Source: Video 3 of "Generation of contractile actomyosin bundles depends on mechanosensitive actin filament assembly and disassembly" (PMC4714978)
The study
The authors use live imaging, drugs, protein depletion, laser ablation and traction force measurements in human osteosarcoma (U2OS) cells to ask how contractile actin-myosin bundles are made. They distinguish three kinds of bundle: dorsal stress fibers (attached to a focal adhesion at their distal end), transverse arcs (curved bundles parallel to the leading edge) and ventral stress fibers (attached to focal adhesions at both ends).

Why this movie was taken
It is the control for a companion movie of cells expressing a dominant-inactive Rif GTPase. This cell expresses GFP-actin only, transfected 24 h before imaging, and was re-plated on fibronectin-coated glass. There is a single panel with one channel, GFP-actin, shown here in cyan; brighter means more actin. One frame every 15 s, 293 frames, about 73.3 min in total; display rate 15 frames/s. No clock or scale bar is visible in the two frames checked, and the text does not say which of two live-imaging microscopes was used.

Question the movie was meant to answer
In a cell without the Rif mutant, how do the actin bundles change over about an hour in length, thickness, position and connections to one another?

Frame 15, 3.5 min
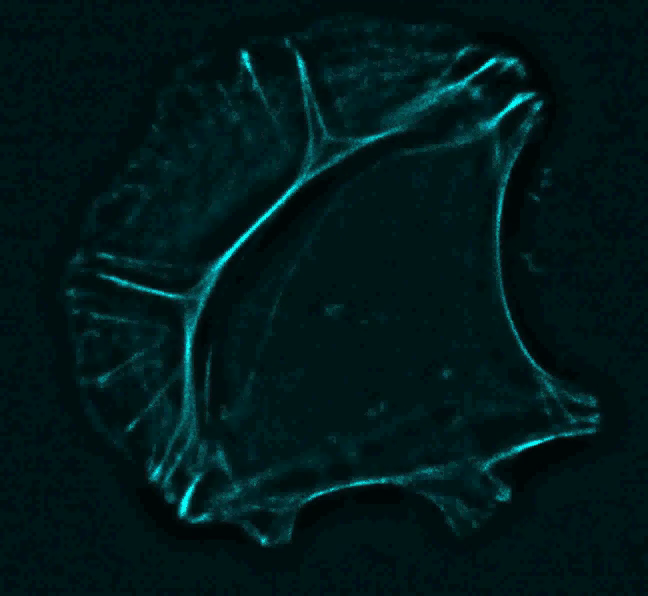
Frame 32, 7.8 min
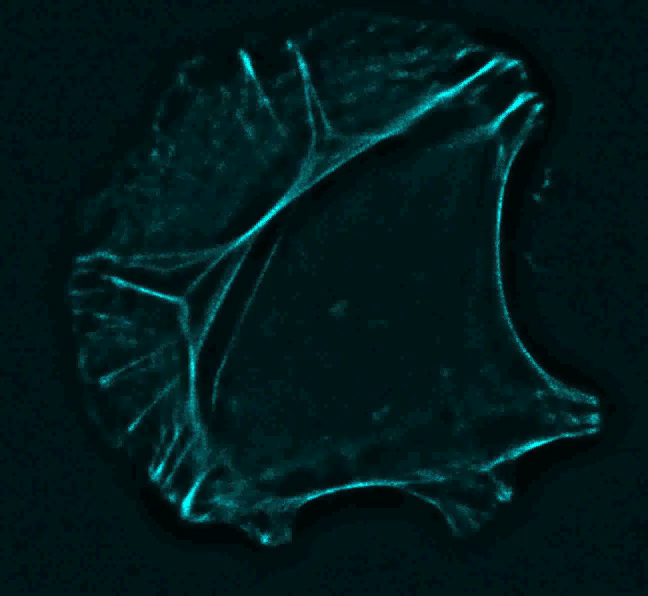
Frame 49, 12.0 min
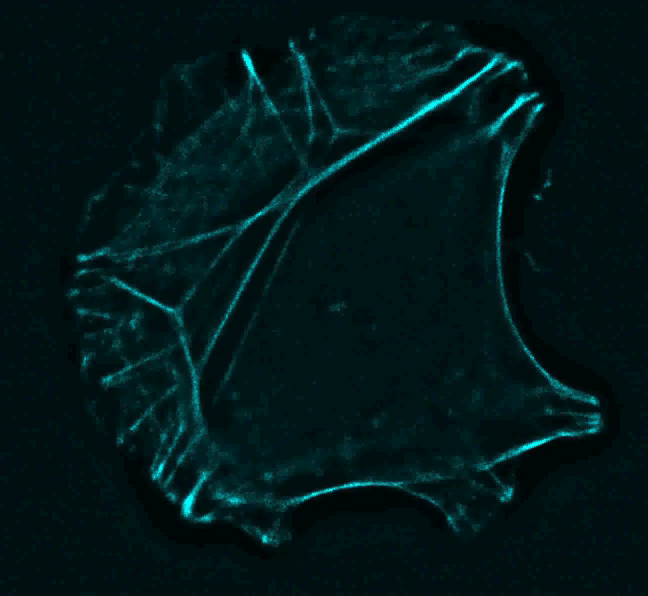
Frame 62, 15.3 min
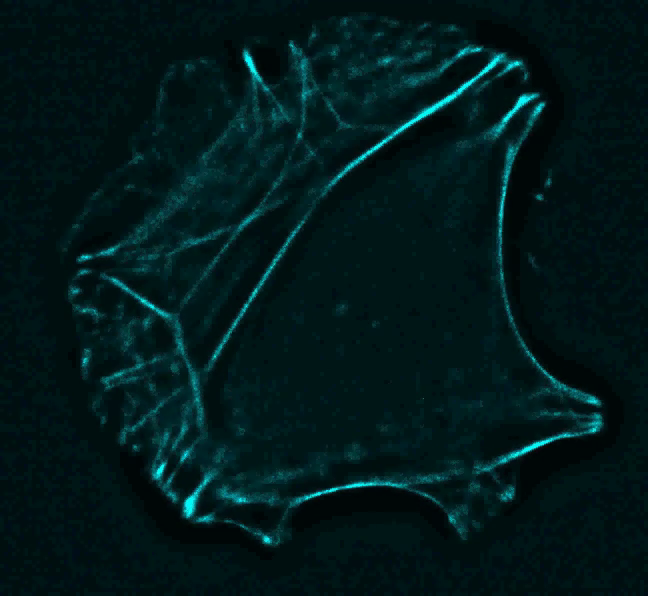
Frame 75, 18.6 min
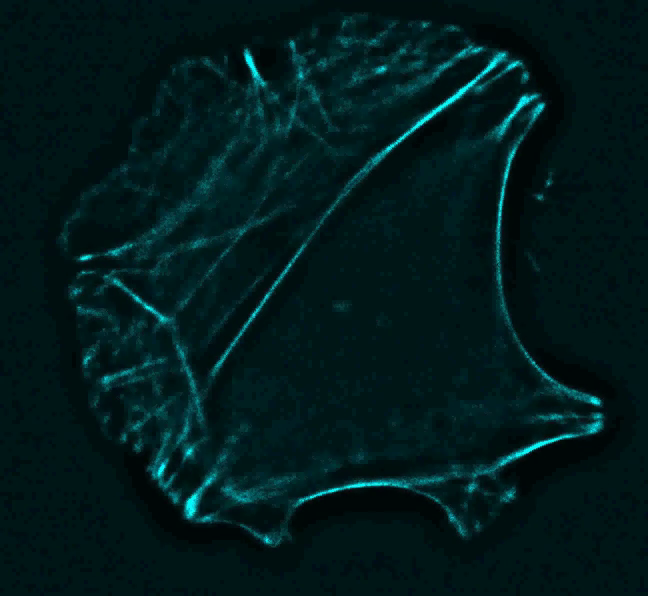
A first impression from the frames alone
The arc unzips into two cables from a moving fork that starts at a dorsal-fiber junction. Seen: a small web at the flank junction opens into a triangle, its fork travels along the arc toward the front corner, and at about 14-15 min the inner cable is free of the outer strand that the dorsal fibers still hold. Established: arcs are myosin-containing bundles that grow partly by fusing with other arcs. Inference: the arc remained a composite of separable strands, and sideways pull at dorsal fibers peels it apart. This is fusion run in reverse, and it sends one daughter to straighten and the other to disassemble.

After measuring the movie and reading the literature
A thick actin cable splits lengthwise in two
In one crawling human cell, a thick curved actin cable came apart lengthwise over about ten minutes: the inner strand straightened into a cable spanning the cell, while the outer strands, still tethered to fibers at the front and side, faded.

The causal test, cutting a holding dorsal fiber, cannot be run on this movie, and no other opened movie shows a clear repeat (0 of 3, all perturbed cells). What follows is one event in one cell.

At the start, a thick curved actin bundle runs parallel to the front of a U2OS cell, hooked by dorsal fibers at the flank and at the front. Between about 4 and 15 min it comes apart lengthwise. A web opens at the flank junction, grows into a triangle, and its apex moves along the arc. By frames 60-64 a smooth inner cable is clear of the outer strands between the two junctions.

A kymograph of the valley beside the traced inner cable supports this. Mid-arc shows no gap at frames 14-22 (open fraction 0.00) and 0.72 at u100-140 by frames 38-44. The gap front advances at 19.3 then 6.3 px/min, about 1.6 and 0.5 um/min (scale). These numbers depend on a strict threshold: looser ones leak, steps partly reflect strand switching, and tracking stops near u=150, so the last stretch is by eye. The first account needs correcting: a second gap lies at the front junction from early on, at least two outer strands exist, and a thin front strand still meets the inner cable at frames 60-74.

The best reading is separation of an incompletely merged arc. That dorsal fibers peel it is inference; the inner cable itself straightens inward (by eye), and the fibers may simply hold. Signal summed across strands fell by 25-33%, some of it before the gap arrived, so this is not fusion simply reversed. Strands already separate in z cannot be excluded in one deconvolved plane. The inner cable later thins from its lower end, and without an adhesion marker its attachment at both ends rests on the authors' label.

The paper shows this cell at 0 and 20.5 min, either side of the split, and captions it as fusion; its model has no splitting. Splitting of ventral stress fibers is already in print, as PMC7877910 states citing Young and Higgs 2018. Left as new is an arc parting at dorsal-fiber junctions into daughters with different fates. It is a real, modest, single-case extension of known behaviour, and a caution about the fusion caption.

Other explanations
1) Strands already separate in z or abutting below resolution, only diverging (about 25%). For: single plane, 2D deconvolution; webs at junctions from frame 1. Against: a sharp single mid-arc line and open fraction 0.00 before the gap arrives, which does not exclude z. 
2) Outer strands are newly arrived arcs rather than daughters (about 10%). For: new arc material appears in front from about frame 52, which also blurs the fate of the outer strands. Against: outer strands at frames 24-44 are continuous with the unsplit bundle. 
3) The faint line parallel to the cable replaces it (about 3%). Against: it lies separately beside the inner cable and fades by about frame 56. 
4) Artefact of drift, focus, deconvolution or compression (about 2%). Against: the change is continuous over dozens of frames while the cell is nearly still.

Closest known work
PMC7877910 (opened) is nearest: it states that pre-existing ventral stress fibers can undergo 'splitting' to generate new, adjacent ventral stress fibers, citing Young and Higgs 2018, Current Biology (not opened). Same: lengthwise splitting of a stress fiber. Left as new: here the parent is a transverse arc held by dorsal fibers, the gaps begin at those junctions, and the daughters have different fates. PMC4714978 (source, opened): same cell; reports fusion at such junctions, not splitting. PMC9561149 (opened): caldesmon and force balance; no fiber splitting in the passages found. PMC6281606, PMC3718327, PMC11118565, PMC8391736: search openings only, not opened.

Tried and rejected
Two automatic fork trackers jumped between strands and were discarded; the maximum-score fork estimate of a check was noisy and also dropped. The valley kymograph worked only at ratio <0.55 and leaked at 0.65-0.75, so the fitted speeds depend on that threshold. Intensity conservation was tested and not found; it is weak evidence because the movie is deconvolved and display-scaled. Smooth versus stepwise motion could not be settled. The first reader's single fork and single outer strand are both too simple.

